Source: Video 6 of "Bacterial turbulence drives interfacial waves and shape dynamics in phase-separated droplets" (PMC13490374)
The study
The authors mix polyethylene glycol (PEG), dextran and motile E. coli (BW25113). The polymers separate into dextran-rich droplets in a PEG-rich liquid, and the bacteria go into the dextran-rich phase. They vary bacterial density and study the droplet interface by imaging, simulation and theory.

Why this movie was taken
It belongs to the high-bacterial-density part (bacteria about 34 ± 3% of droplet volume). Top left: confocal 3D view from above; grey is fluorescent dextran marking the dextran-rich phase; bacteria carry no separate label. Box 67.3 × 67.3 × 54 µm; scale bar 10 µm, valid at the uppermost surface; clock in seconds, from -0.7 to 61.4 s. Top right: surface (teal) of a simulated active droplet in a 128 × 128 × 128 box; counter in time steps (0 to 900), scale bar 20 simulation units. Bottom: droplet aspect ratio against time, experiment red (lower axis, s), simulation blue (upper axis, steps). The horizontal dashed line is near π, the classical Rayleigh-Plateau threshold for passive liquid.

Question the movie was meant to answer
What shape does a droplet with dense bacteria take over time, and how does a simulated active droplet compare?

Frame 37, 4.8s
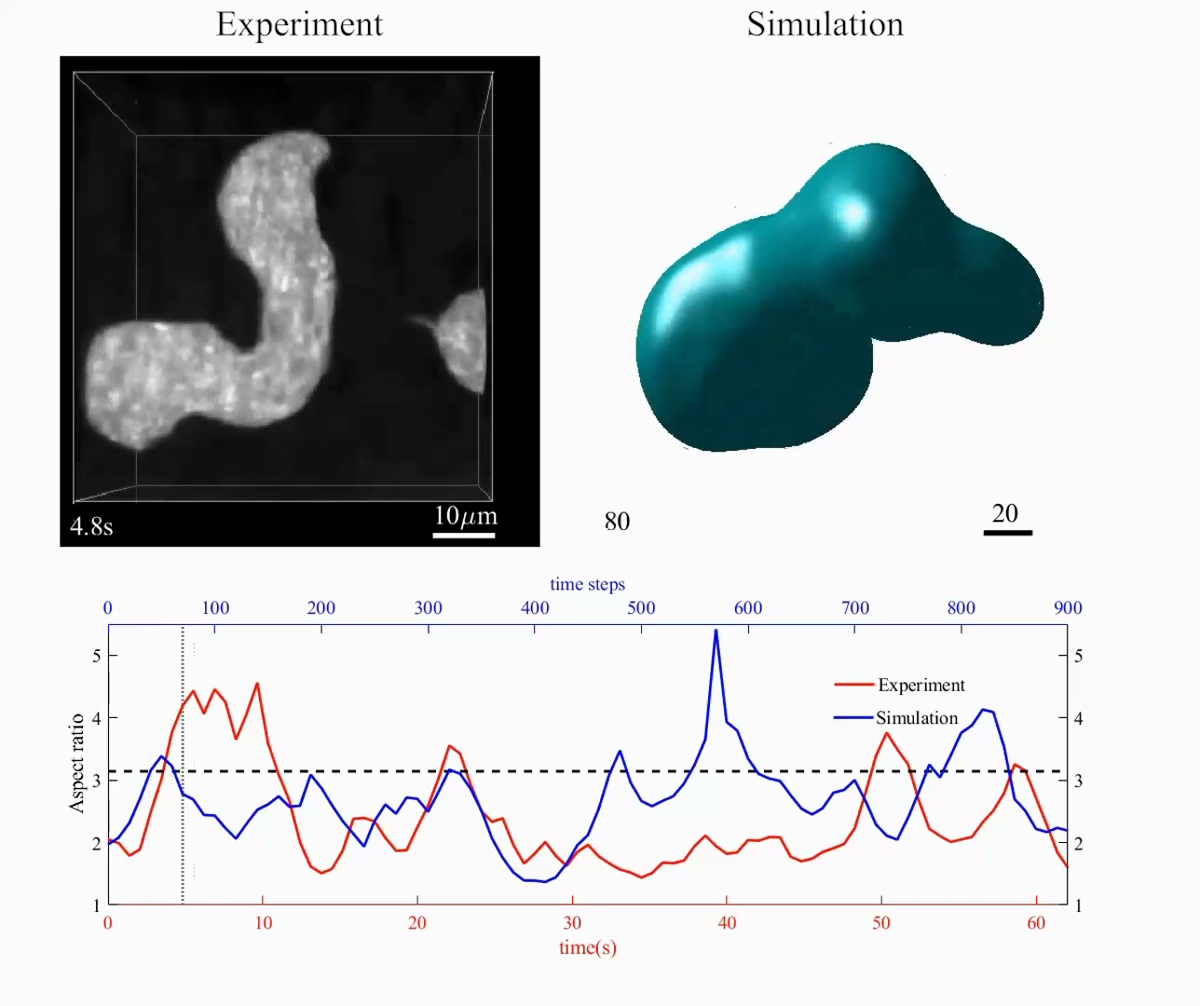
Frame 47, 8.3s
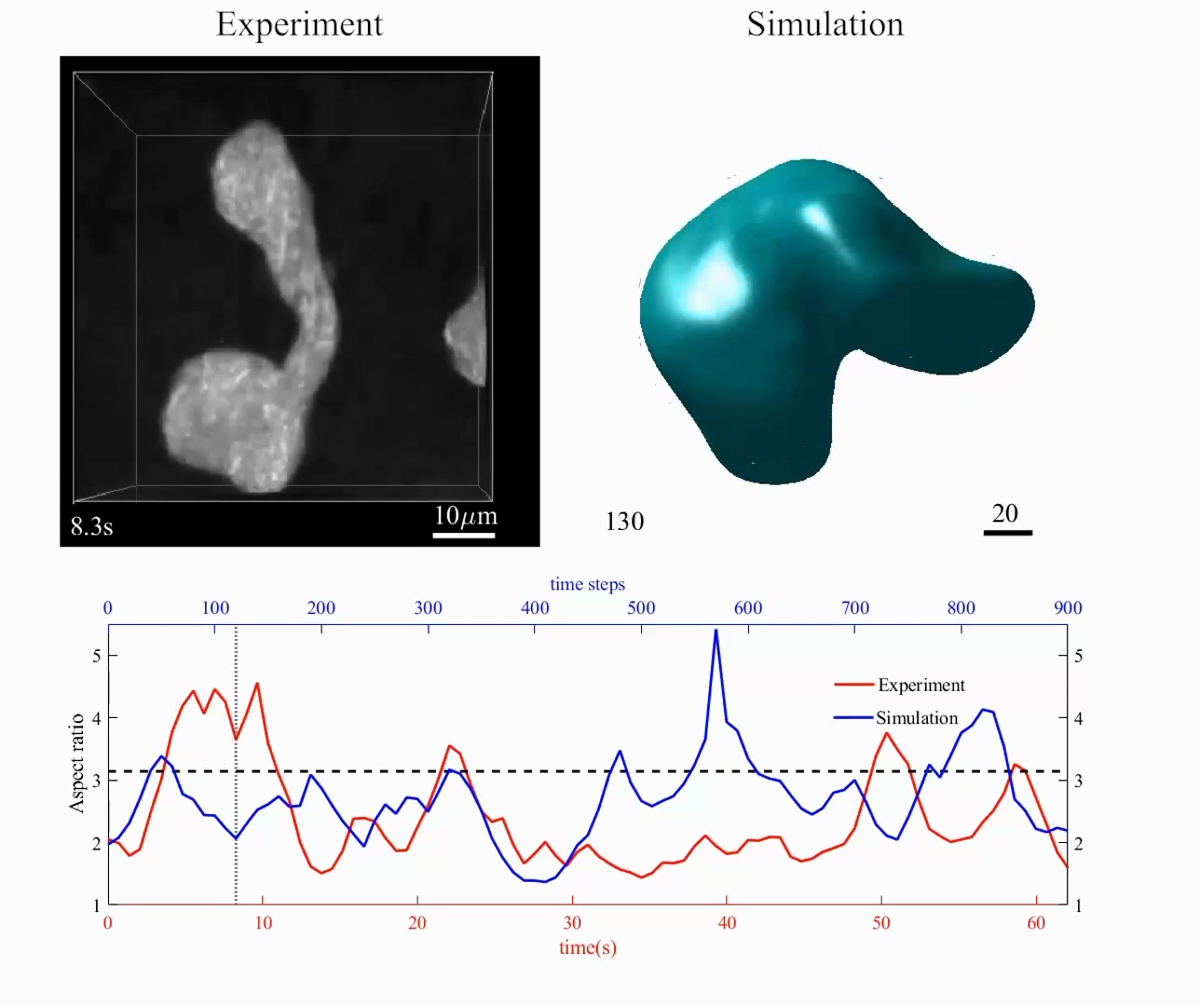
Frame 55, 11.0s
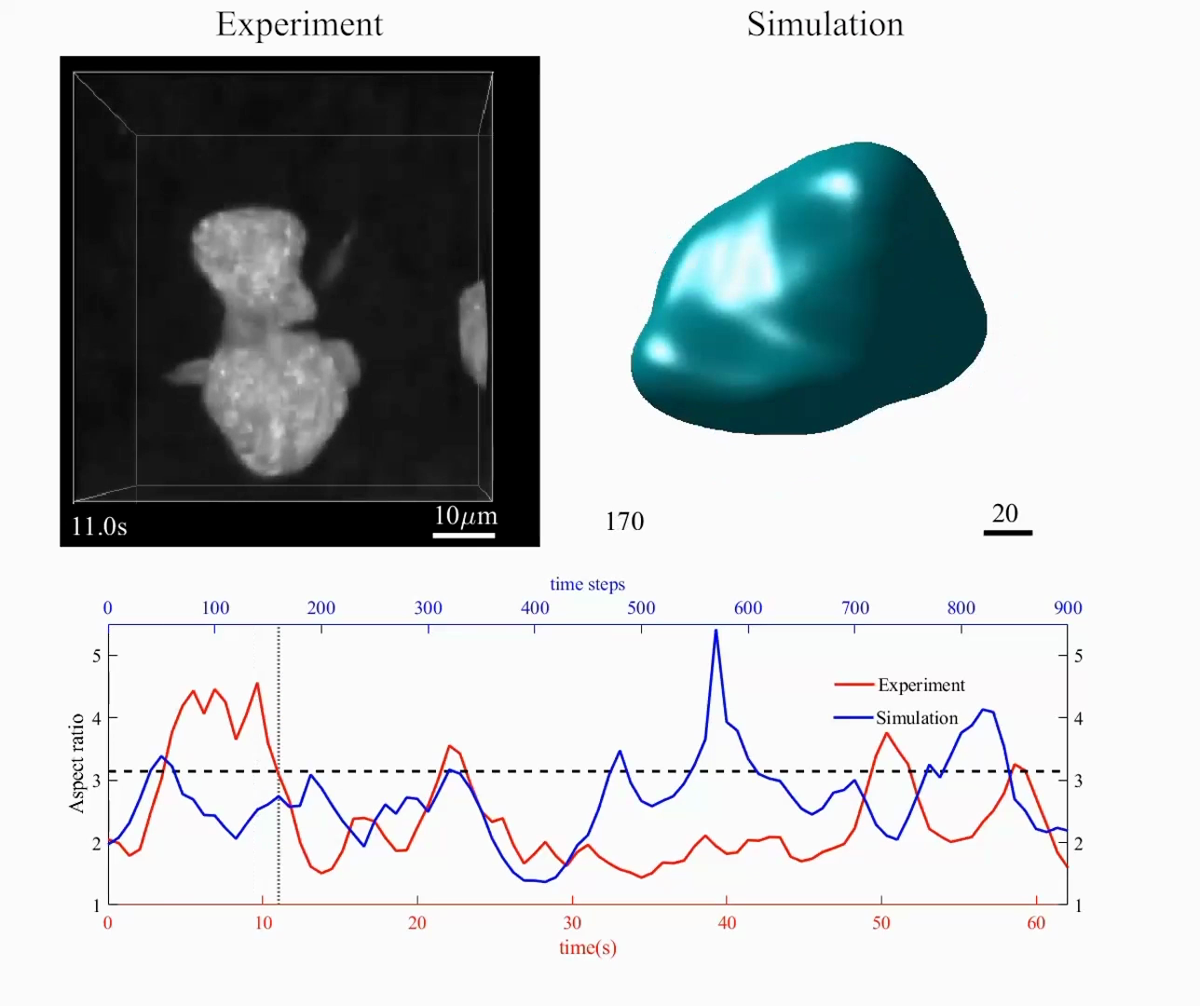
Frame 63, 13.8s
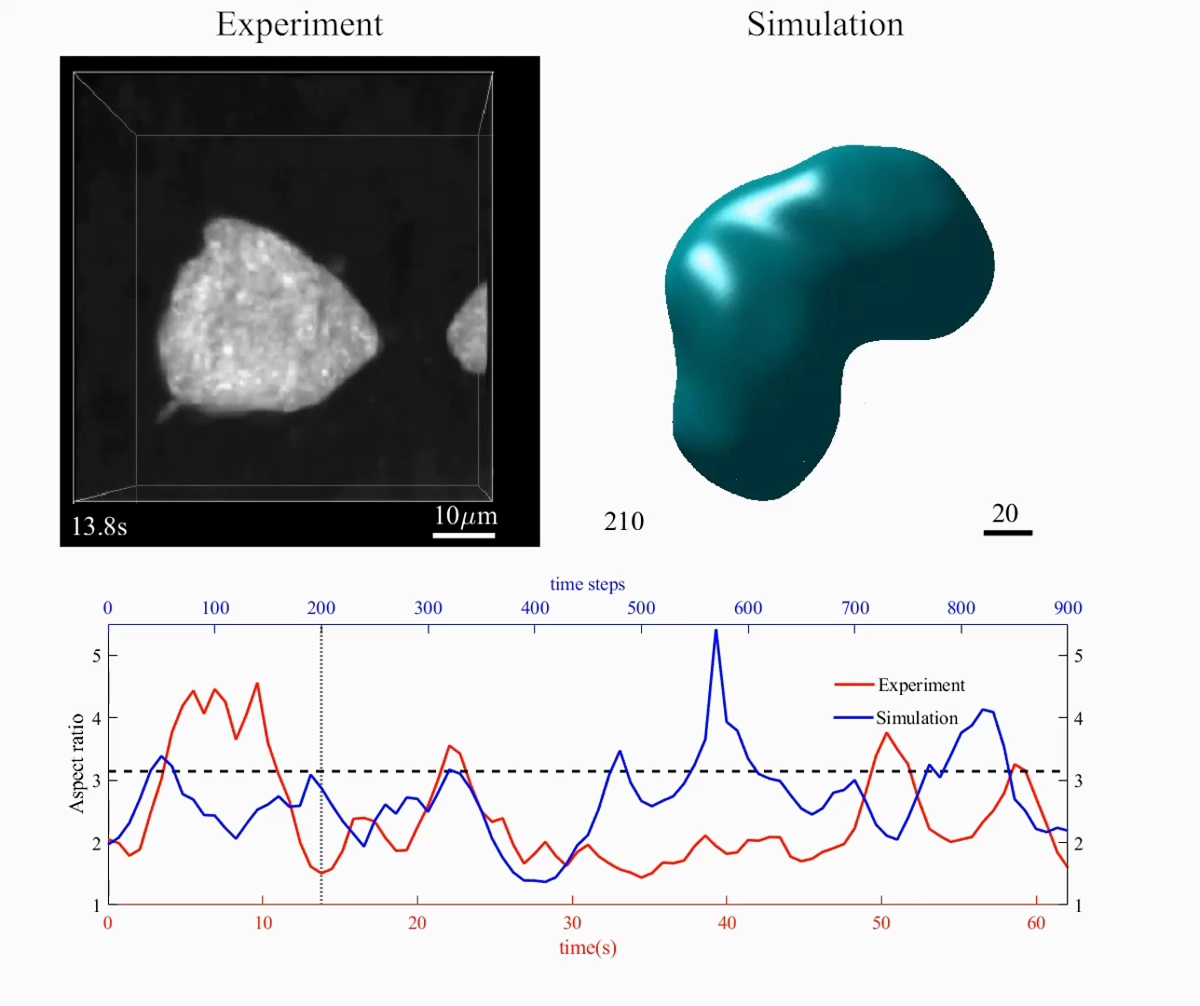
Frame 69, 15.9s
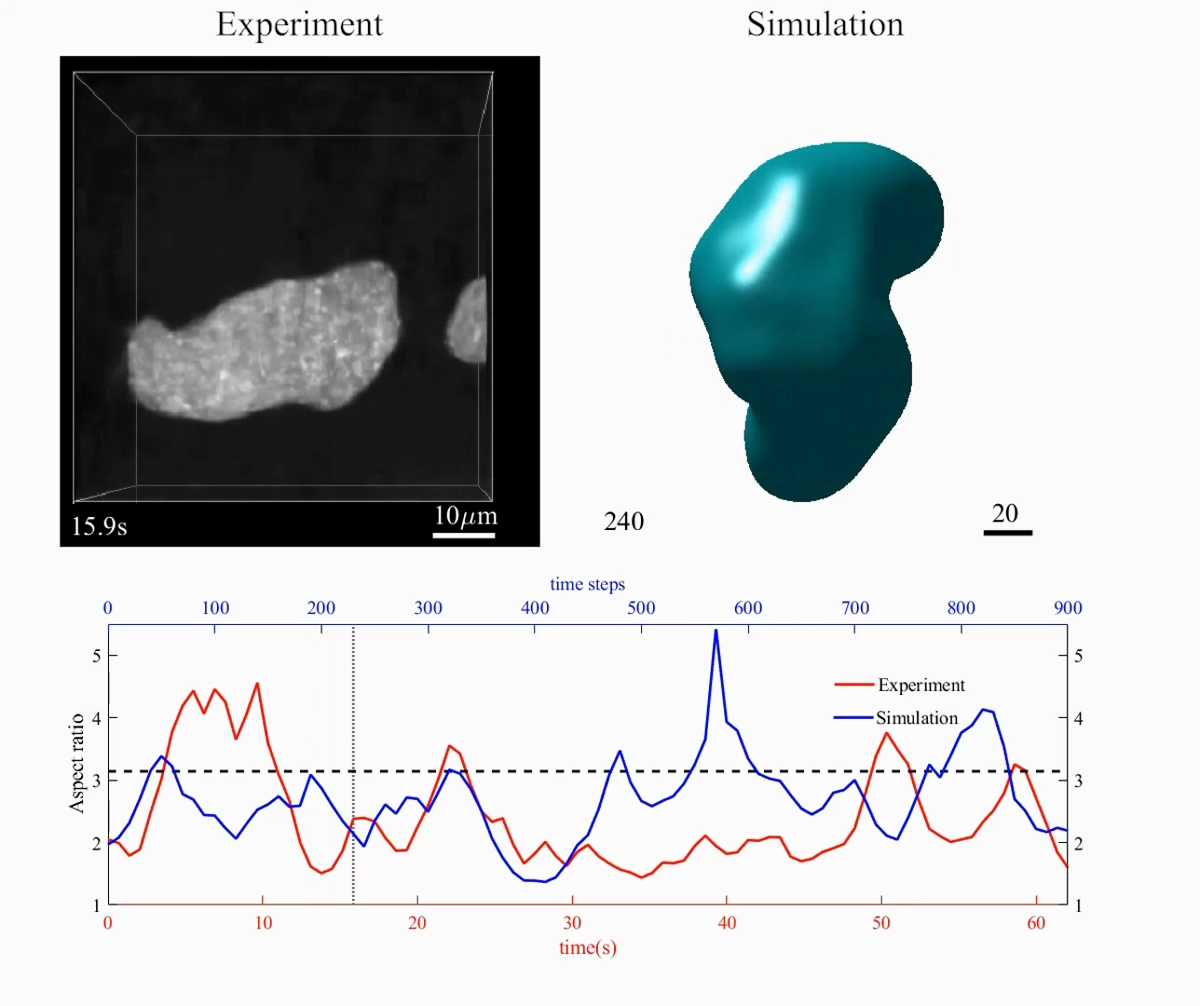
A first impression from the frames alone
Recurrent stretch-then-buckle cycle: each elongation ends in bending, kinking or folding rather than splitting. Seen: bending accompanies or ends lengthening near 4.8, 22.1, 51.0 and 60 s, and the body then compacts or branches. Tension could shorten the body but would not create the new bends and concavities. Inference: cells aligned along the column extend it until an extensile bend instability redirects the outflow, giving a built-in limit on length and perhaps protecting the body from pinching. Orientation is not imaged, and four events in one droplet do not establish a rule.

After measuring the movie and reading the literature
Bacteria-filled droplets bend as they stretch
In one movie, a droplet packed with swimming bacteria bent or kinked around all four of its main stretches, but bending came before, during or after lengthening, so a fixed stretch-then-buckle cycle is not shown.

The decisive test, cell orientation inside the column, cannot be run on this movie. What can be tested is shape order, and that came out non-significant.

The droplet does bend, kink or fold around 4 of 4 named elongations. Of 90 segmented time points, 79 are unique. The rule that each elongation ends in bending is too strong. In event 1 bending starts while length is still rising, the hooked droplet stays long, then thins to a neck, straightens to a dumbbell and ends by lobe merger. In events 2 and 4 a bent shape straightens before bending again. In event 3 the zigzag grows during lengthening. The body did not split, but a marked neck formed after the strongest bend, so protection from pinching is not shown.

Concavity follows length (r=0.80). With repeats removed, no before/after asymmetry is significant (p 0.09 to 0.76), and bow/length is 0.159 while lengthening against 0.139 while shortening. Some counts favour the reader: bow is larger soon after the length peak in 5 of 7 peaks, and before in 2 of 7. Movie 8's main droplet leans the same way (0.144 against 0.242), Movie 7's does not. Seven peaks in one droplet could hide a weak order, and bow is noisy: one repeated image gave 3.3 and 9.4 um.

The best explanation is changing collective flow. The paper's flow maps show outflow at both ends of a lengthening droplet, then a sideways jet where the arch appears (SI Fig. 31). The simulation, without an explicit director field, also makes S and C shapes, straightens from one and shows no significant order. That jets bent this particular droplet is inference, since its flow is not shown.

An extensile bend instability stays open. Cells are aligned in thin filaments (SI Fig. 36), about ten times narrower than the columns (SI Fig. 37). Image texture cannot reveal alignment in the columns because it stays near image-vertical whatever the body axis. The two pictures could also be one, if alignment drives the jets.

The source displays this: SI Fig. 29 appears to be event 1, mirrored, captioned stretching and twisting, and Section S5 describes flow-driven protrusions and alternation with rounder shapes. Bend instability in aligned extensile gels is known (PMC9617906). What remains is an order claim for one droplet that the data neither establish nor exclude.

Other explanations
1. Extensile bend instability of aligned cells that redirects outflow and ends lengthening (the reader's idea). For: E. coli are pushers; bow later than length in 5 of 7 peaks; Movie 8 leans the same way; cells are aligned in thin filaments (8 +/- 5 degrees, 11 cells, 3 protrusions; SI text and Fig. 36), and thin filaments also kink with time (SI Fig. 35). Against: no significant order (p 0.09-0.76); 2 of 4 events bent before the straight state; alignment is shown for about 2 um filaments, not about 20 um columns; a director-free model bends too. Missing test: cell orientation. Image texture cannot replace it: it lies on average 8 degrees from image-vertical but 36 from the body axis (29 elongated frames). Probability 0.2; not exclusive of the jet picture.
2. Geometry and capillary retraction alone: a longer body has more contour to bend. For: r=0.80 at lag 0. Against: new bends form while length still rises (4.1-4.8 s). Probability 0.08.
3. Projection, sampling or skeleton noise. For: one view, 0.69 s steps, 11 repeated volumes, bow 3.3 against 9.4 um on one repeated image. Against: hook and L shapes are plain by eye and in SI Fig. 29. Explains part of the bow values, not the bends: 0.07.

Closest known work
Nearest: PMC13490374 (source; opened), same droplets, bends displayed and flow mapped; what is left is only the order measurement, which came out non-significant. PMC9617906 (opened, passages): flow-aligned extensile microtubule gels bend in-plane or buckle out-of-plane before chaotic flow; same generic idea, but a gel in a channel, no droplet, no bacteria. Abstract openings only: PMC10165807 (bend instability under light-controlled stress), PMC6533293 (growth-driven buckling in B. subtilis biofilms), PMC9407364 (E. coli in lipid vesicles, membrane tubes).

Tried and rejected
Aspect ratio alone as elongation measure (bending lowers it). Texture direction as cell orientation (locked near image-vertical). Fixed bend-after-stretch order (repeated without duplicate volumes). First Movie 8 script failed, rerun in a check. Movie 5 not measured. Searches for active nematic droplet simulations returned no direct match, which does not show that none exists.

